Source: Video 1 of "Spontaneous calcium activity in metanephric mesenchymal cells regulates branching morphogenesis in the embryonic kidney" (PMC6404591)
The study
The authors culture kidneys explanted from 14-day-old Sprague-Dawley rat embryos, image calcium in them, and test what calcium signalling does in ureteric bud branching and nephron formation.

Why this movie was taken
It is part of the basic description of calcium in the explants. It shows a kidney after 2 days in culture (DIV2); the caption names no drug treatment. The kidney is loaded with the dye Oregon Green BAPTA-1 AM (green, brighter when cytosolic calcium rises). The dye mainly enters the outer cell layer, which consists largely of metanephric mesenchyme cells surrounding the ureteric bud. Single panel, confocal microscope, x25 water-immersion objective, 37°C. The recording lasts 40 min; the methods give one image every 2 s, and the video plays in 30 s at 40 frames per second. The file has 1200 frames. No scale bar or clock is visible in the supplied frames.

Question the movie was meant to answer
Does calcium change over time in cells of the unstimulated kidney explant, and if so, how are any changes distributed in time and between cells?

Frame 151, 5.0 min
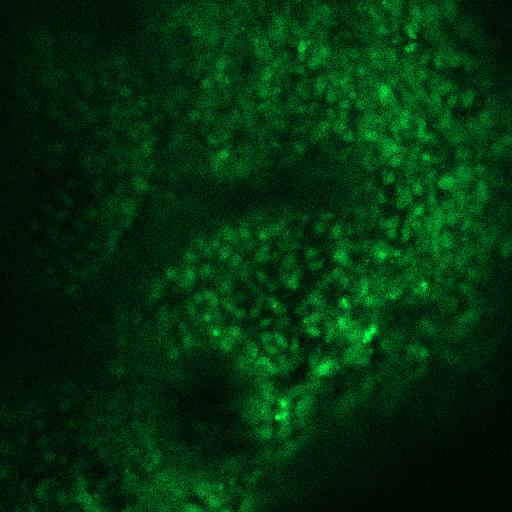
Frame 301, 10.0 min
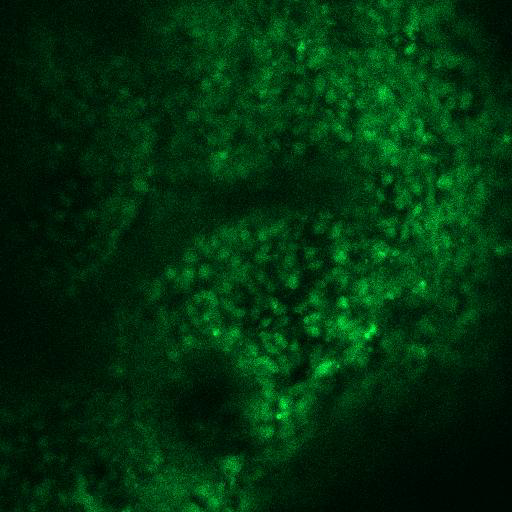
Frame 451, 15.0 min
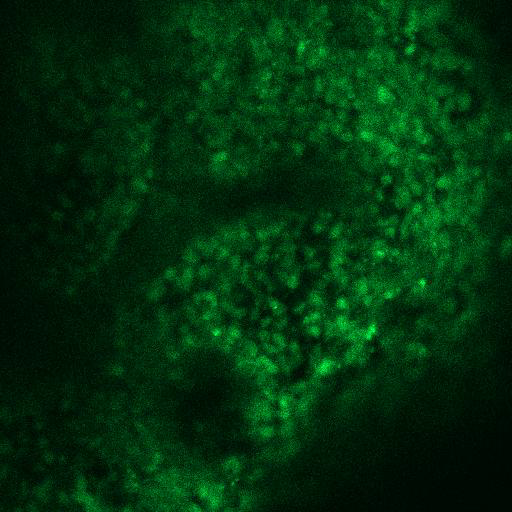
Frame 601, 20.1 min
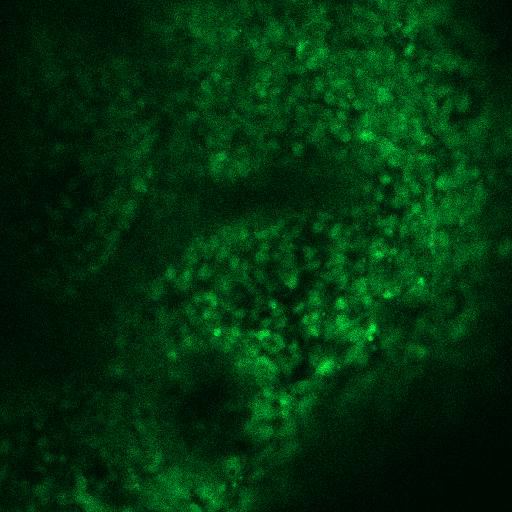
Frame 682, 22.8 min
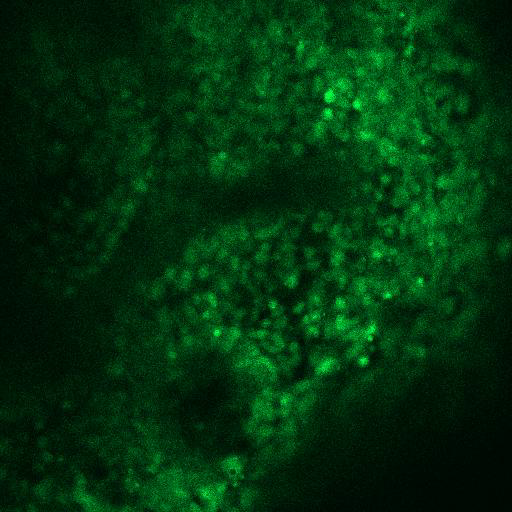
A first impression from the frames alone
A single site fires about thirteen times while its neighbours stay quiet. Seen: repeated reversible Oregon Green BAPTA-1 rises, irregularly spaced and including a pause of over 3 min. They occur both before and after the wave without recruiting adjacent cells. Inference: this is a local high-excitability site, perhaps a distinct cell type, a cell receiving a bud signal, or a damaged cell with a leaky membrane. Its independence from the wave suggests that single-cell firing and group spread are separate modes.

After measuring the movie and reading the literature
One kidney cell fires calcium alone, repeatedly
In the one available movie of a cultured embryonic rat kidney, a single cell raised its calcium strongly about 13 times in 40 minutes (no other of 523 spots measured had more than 7 rises that large) without reliably setting off its neighbours, and the movie does not show why or what kind of cell it is.

What cannot be tested comes first. There is one movie, one such cell, and no marker, membrane dye, z-stack or drug for it. Its type, its trigger and its calcium source are therefore unknown.

The reported event is real. One roundish cell on the lower rim of the rounder dark zone changes brightness more than any other place in the field. It rises and falls 12 to 16 times depending on threshold, 13 at the middle setting, at irregular intervals averaging 3.0 minutes, with a quiet stretch of 3.3 minutes. The rises are plateaus of about a minute, and the cell is elevated about half the time.

How unusual is it? For rises above 20% it has 14 against at most 7 in 523 other regions. At the paper's own 10% threshold the lead shrinks to 16 against as many as 14. My census also finds fewer active regions than the paper reports, so it may undercount the others.

The rises look like calcium and not movement: the active outline stays put, and the specks and tissue just below it follow only weakly or not at all. Some facts complicate this. The resting level climbs from 52 to above 70 grey levels, and the cell's internal contrast nearly doubles while its surroundings do not sharpen. The cell may be drifting into the optical plane, or its resting calcium may be rising; neither would make minute-scale rises, but damage is not excluded.

Neighbours are not driven: of 11 usable onsets, 10 are followed by essentially no mean change nearby. In the exception two neighbours flashed seconds later, but their timing overall is no better than chance, with only three flashes to test. Neighbours also fire by themselves, so they are not quiet. The cell fires before, during and after the remote group wave. One wave cannot show that single-cell firing and group spread are separate modes.

I considered a scavenger cell because of a dark inclusion and bright specks. Similar dark spots and specks are common across the field, so this is now a weak possibility. Macrophages are known in mouse kidney explants, but recorded fish macrophage transients are much shorter.

The source paper already describes irregular, uncorrelated, ER-dependent transients and rare spread, shows a cell with about eleven peaks and minute-long plateaus. Figures 1 to 4 and the supplement were all examined. What remains is one striking example of an already reported behaviour.

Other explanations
(1) Phagocyte/macrophage, 0.12. For: round dark inclusion and bright specks; macrophages occur in mouse kidney explants. Against: the inclusion is not distinctive: 125 of 517 dark spots in the field are as deep by the same filter (many may be gaps between cells), and 302 bright specks occur field-wide, 6 within 25 px of the site. The cell body barely moves; zebrafish macrophage transients last ~15 s against a median 69 s; no marker.
(2) Damaged or dying cell, 0.12. For: rising trough (52 to ~75), inclusion and specks; 6% apoptotic index in explants. Against: every large rise recovers most of the way and amplitude grows. A dye test is needed and cannot be run.
(3) Focus change or cell process entering the plane, 0.05 for the events; likely contributor to the slow brightening. Against for events: fixed outline, weakly coupled specks and surroundings. A z-stack cannot be obtained, and a movement confined to this one cell is not fully excluded.
(4) Compression or display artefact, <0.01.
(5) Trigger of neighbours or of the group wave, 0.05. For: a neighbour pair and the remote wave both rose ~0.3 min after one onset. Against: 16% of random times follow an onset within 0.5 min; other usable onsets evoke nothing.
(6) Cell receiving a bud signal: position only, untestable here.

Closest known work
Nearest, opened: PMC6404591 (source). Same: irregular, plateau-like, independent single-cell firing with about 11 or more events in example cells. Left as new: only the description of one outlier in Video 1, with large amplitude and half its time elevated.
PMC6374076 (opened in passages): macrophages in embryonic mouse kidney and explants engulf cells; the passages read show no calcium imaging.
PMC13206805 (opened in passages): repetitive macrophage calcium transients at fish wounds, ~15 s; different species, context and duration.
PMC13171100 (opened in passages): spontaneous calcium events in individual meningeal macrophages, adult mouse.
PMC8534458 (opened in passages): apoptotic cells raise calcium in cultured phagocytes.
PMC3070816 (not opened, search abstract only): calcium/NFAT in nephrogenesis.

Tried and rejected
Phagocyte as a strong reading: weakened when dark spots and specks proved common in the field. Perfectly steady specks: an earlier high/low comparison suggested this; regression shows weak positive coupling, median slope 0.10. Return to a constant trough: rejected, it rises. 'Twice as active as any other cell': true at 20% threshold only. Whole-field focus drift and duplicate frames: rejected. Neighbour recruitment: ring trace looked coupled, mostly optical spill; timing p=0.38. Triggering of the wave: one coincidence, 16% chance. Positive control: the same maps recover the 23-min group wave and other firing cells. My census finds only 20-35 of 523 ROIs (4-7%) with 5 or more events at 10% against the paper's mean ~39% of cells; my ROIs were not curated cells and filtering differs, so it may undercount activity elsewhere and flatter this cell.

